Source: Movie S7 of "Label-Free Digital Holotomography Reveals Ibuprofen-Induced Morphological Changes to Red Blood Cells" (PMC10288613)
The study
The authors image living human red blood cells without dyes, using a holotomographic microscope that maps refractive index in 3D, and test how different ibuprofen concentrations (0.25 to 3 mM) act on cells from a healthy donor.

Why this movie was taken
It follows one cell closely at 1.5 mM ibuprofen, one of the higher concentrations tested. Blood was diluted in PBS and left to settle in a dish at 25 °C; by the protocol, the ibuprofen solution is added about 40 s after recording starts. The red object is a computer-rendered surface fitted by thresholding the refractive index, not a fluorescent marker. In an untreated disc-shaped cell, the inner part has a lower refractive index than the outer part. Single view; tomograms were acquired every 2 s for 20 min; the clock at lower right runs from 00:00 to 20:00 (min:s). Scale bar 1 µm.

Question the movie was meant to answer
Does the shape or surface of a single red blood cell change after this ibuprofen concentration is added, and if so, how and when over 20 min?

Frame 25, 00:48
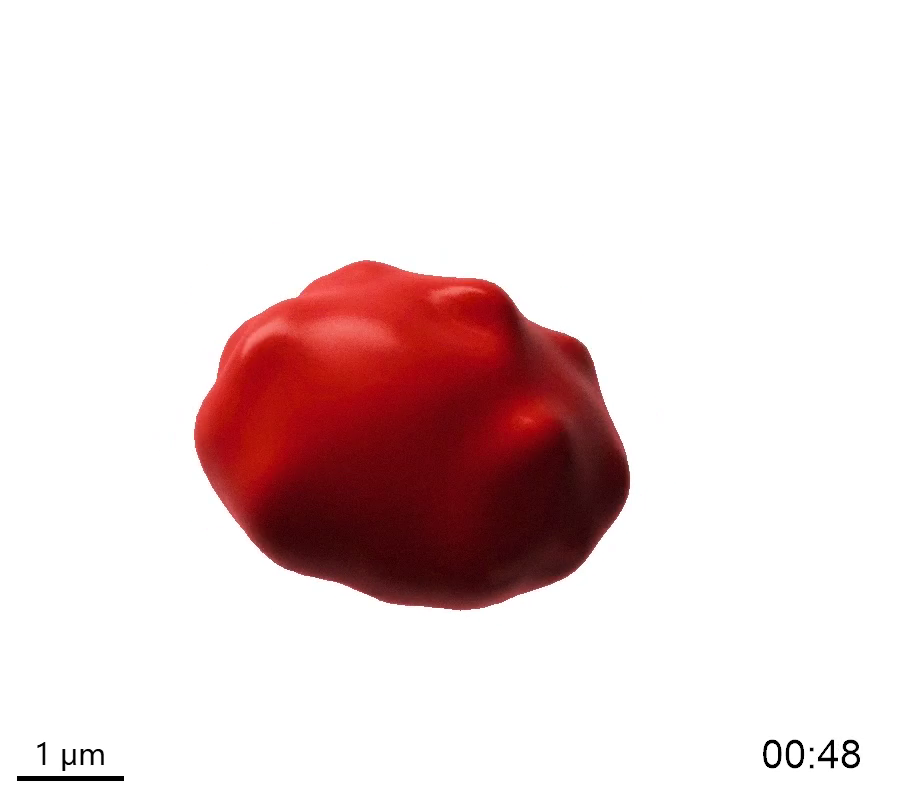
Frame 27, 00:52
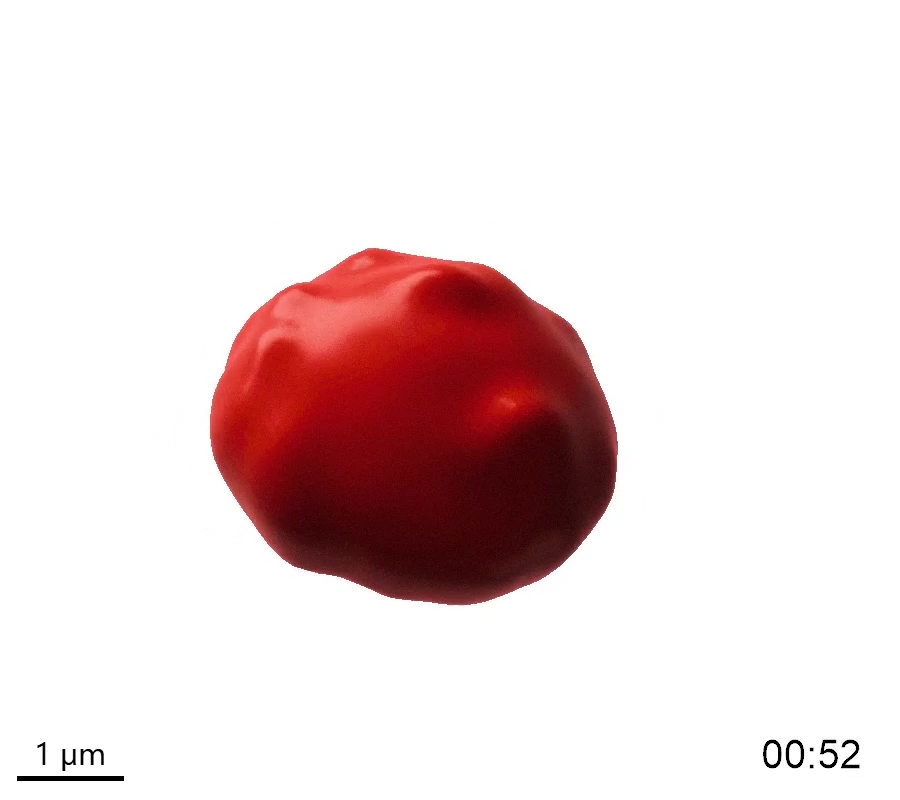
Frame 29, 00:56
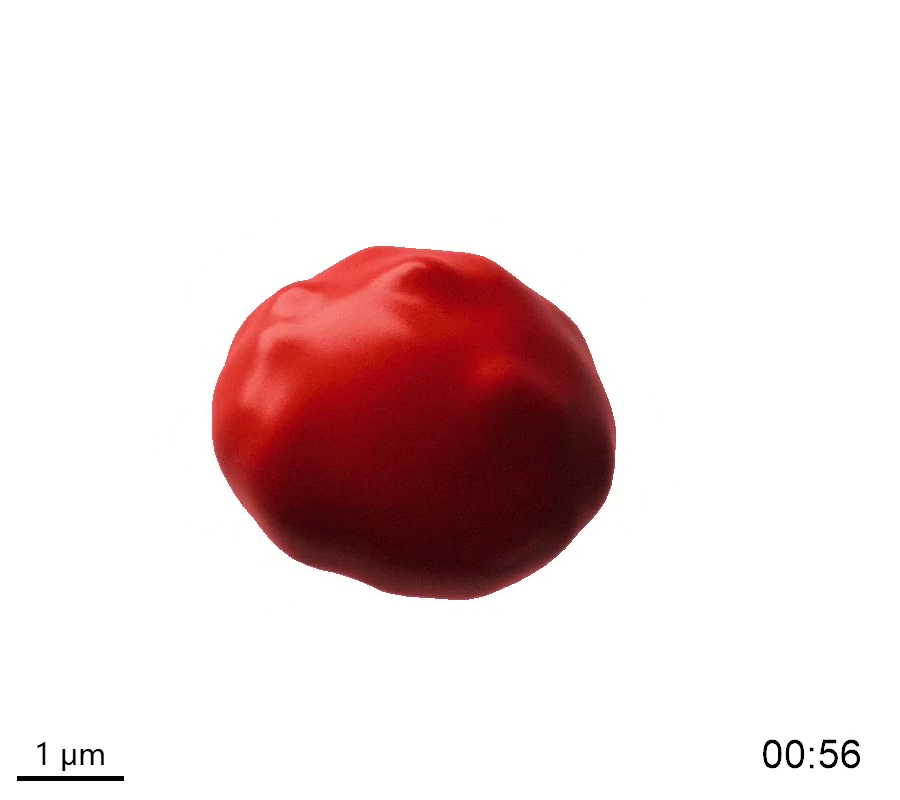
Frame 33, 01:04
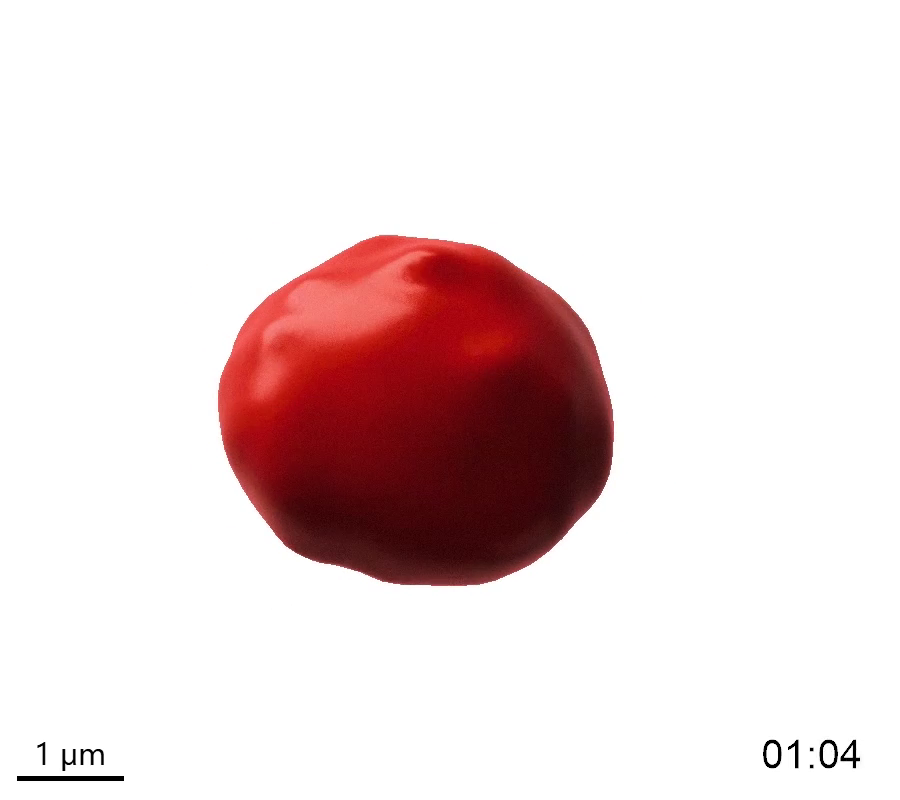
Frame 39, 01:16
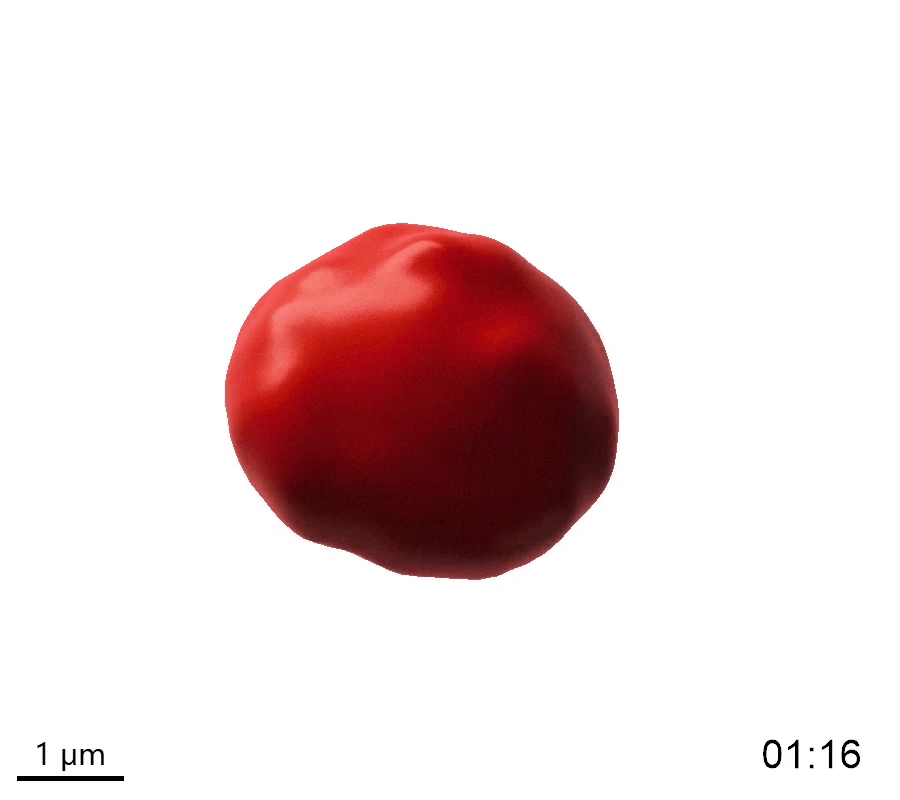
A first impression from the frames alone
Surface relief is non-monotonic: knobby, then smoother, then a quiet interval, then bumpy again. Frames: clear knobs at 00:48–00:52 sink to a nearly smooth face by 01:04–01:16. The relief stays weak for about two minutes apart from brief fluctuations, then strengthens from about 03:20, with a sharp crest by 04:32. A single rise to equilibrium would not give this dip and delay. Inference: the first knobs may be a kinetic buckling pattern made before the skeleton can adjust, later replaced by a slower pattern. Alternatives are a transiently high local drug, pH or osmotic pulse during mixing, or a brief shift into a near-smooth sphero-echinocyte whose fine spicules fall below resolution.

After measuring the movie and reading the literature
Drugged red cells spike, smooth, then re-spike
In two movies of human red cells given the higher ibuprofen doses, most cells sprouted bumps within seconds, rounded into smoother balls, and then slowly became bumpy again over minutes, which looks like overshooting to a later stage of a well-known shape series and coming part of the way back; why they overshoot was not tested.

A red cell given an echinocytic agent passes through a known series: disc, crenated disc, spiky body, then a near-sphere with very small spicules (PMC6474605). I asked whether the bumpy-smooth-bumpy course here is real, general, and in need of a special cause.

What could not be tested comes first. No vehicle, excipient, perfusion or drug-concentration data, raw volumes or SEM were available. Each dose is one field from one donor. Cause is therefore inferred.

The dip is real in the featured cell. Outline roughness goes from 0.24% to 2.3%, falls to 0.76%, and ends at 1.39%. The unsegmented index movie shows the same for that cell. The separate quiet interval is less secure: index texture and the authors' S/V curve climb with no clear pause, and shading relief does not show the first phase.

It is common at high dose, not universal. With a strict early average, the dip with return is found in 5/12 cells by outline and 9/12 by texture at 1.5 mM, 9/11 and 8/11 at 3 mM, and 0/10 by both at 0.5 mM. A looser first pass gave 9/12, 10/12, 11/11 and 9/11. At 0.5 mM the first bumps persist, then 4/10 cells become smooth-edged. This dose dependence favours an overshoot to the spheroechinocyte with partial return (about 70%) over a general buckling transient (about 10%).

Pipetting a small drug volume onto the cells could cause the overshoot. A slow-responding 1.5 mM field with little overshoot agrees; slow low-dose fields that still rise and fall do not. Redistribution of drug in the membrane is equally open.

The smooth phase may hide fine spicules, since apparent area falls by about 24% (Fig. S5). However, the same analysis makes hemoglobin content jump by about 11% in seconds, so its areas and volumes are biased. Water addition also shifts apparent area slightly (Fig. S9).

Final bumps partly match the first knobs (0.25, 8/12 cells; 0.27, 7/11), above the pre-drug pattern in 8/12 and 8/11 cells. Much of this is carried through the dip as low bumps. A wholly new second pattern is therefore doubtful, but true site memory is not shown.

The paper plots the sphericity overshoot and pictures the sequence but writes that spicules never dissolved; AFM there is a single late time. I rate this a new case of a known kind, of modest interest, with drug delivery the main confounder.

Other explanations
1) Kinetic buckling pattern later replaced by a slower new one (first reader): about 10%. For: knobs form within 2-4 s steps. Against: 0/10 cells dip at 0.5 mM; and the final pattern is not wholly new: first-knob pattern vs 20 min, own-cell correlation 0.25 (1.5 mM; 8/12 cells >0.2) and 0.27 (3 mM; 7/11), permutation p < 0.001, after removing ovality (m<3). Not a decisive test of replacement, since the correlations are weak.
2) pH or osmotic pulse: about 10%. Adding water caused no crenation in the authors' control, but did cause a transient area rise of about 2-3 um2 settling over about 4 min (Fig. S9), so addition itself perturbs the readout. Water does not test a hypertonic or pH pulse, and tablet excipients were present (crushed tablet).
3) Imaging or segmentation effect as the cell thickens: about 15% as sole cause, raised because of the impossible Hb-content jump. Against: dip also in unsegmented index data.
4) Vesicle shedding as main cause: about 10%; explains lasting area loss, not returning relief.

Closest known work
Nearest paper opened besides the source: PMC6474605 (opened). Same: the disc - echinocyte I, II, III - spheroechinocyte order, reversible shape change by amphipaths, spheroechinocyte as a sphere with small sharp projections. Differs: static minimum-energy model with confocal cells, no drug time course. PMC10288613 (source, opened): same cells and overshoot curves; does not describe knobs sinking and relief returning. Abstract only: PMC10097772 (electroporation, transient echinocytosis then swelling), PMC8906515 (spheroechinocytes in stored blood). Manrique-Moreno et al. not opened; known through the source as SEM snapshots. Left as new: the measured time course of relief and its dose dependence. Seven searches of openly licensed abstracts found no equivalent; older amphipath kinetics literature is mostly outside that collection.

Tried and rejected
Shading relief as early measure: rejected, lighting-dominated. Contour modes 4-6: noisy, no clear course. Early-maximum counts: biased upward, so re-tested with averages; 1.5 mM outline count fell from 9/12 to 5/12. Rotation-only null for pattern memory: replaced by other-cell null and pre-drug control, then ovality removed and partial correlations taken; effect shrank but stayed. Earlier statement that the relief is quiet for 1-3 minutes in general: withdrawn. Earlier statement that most 0.5 mM cells return to discs: corrected to 4/10 with late outline roughness below 1.3%. si_007 as a repeat: rejected. A check returned nothing and was redone as a check. No 1 mM or vehicle movie opened.

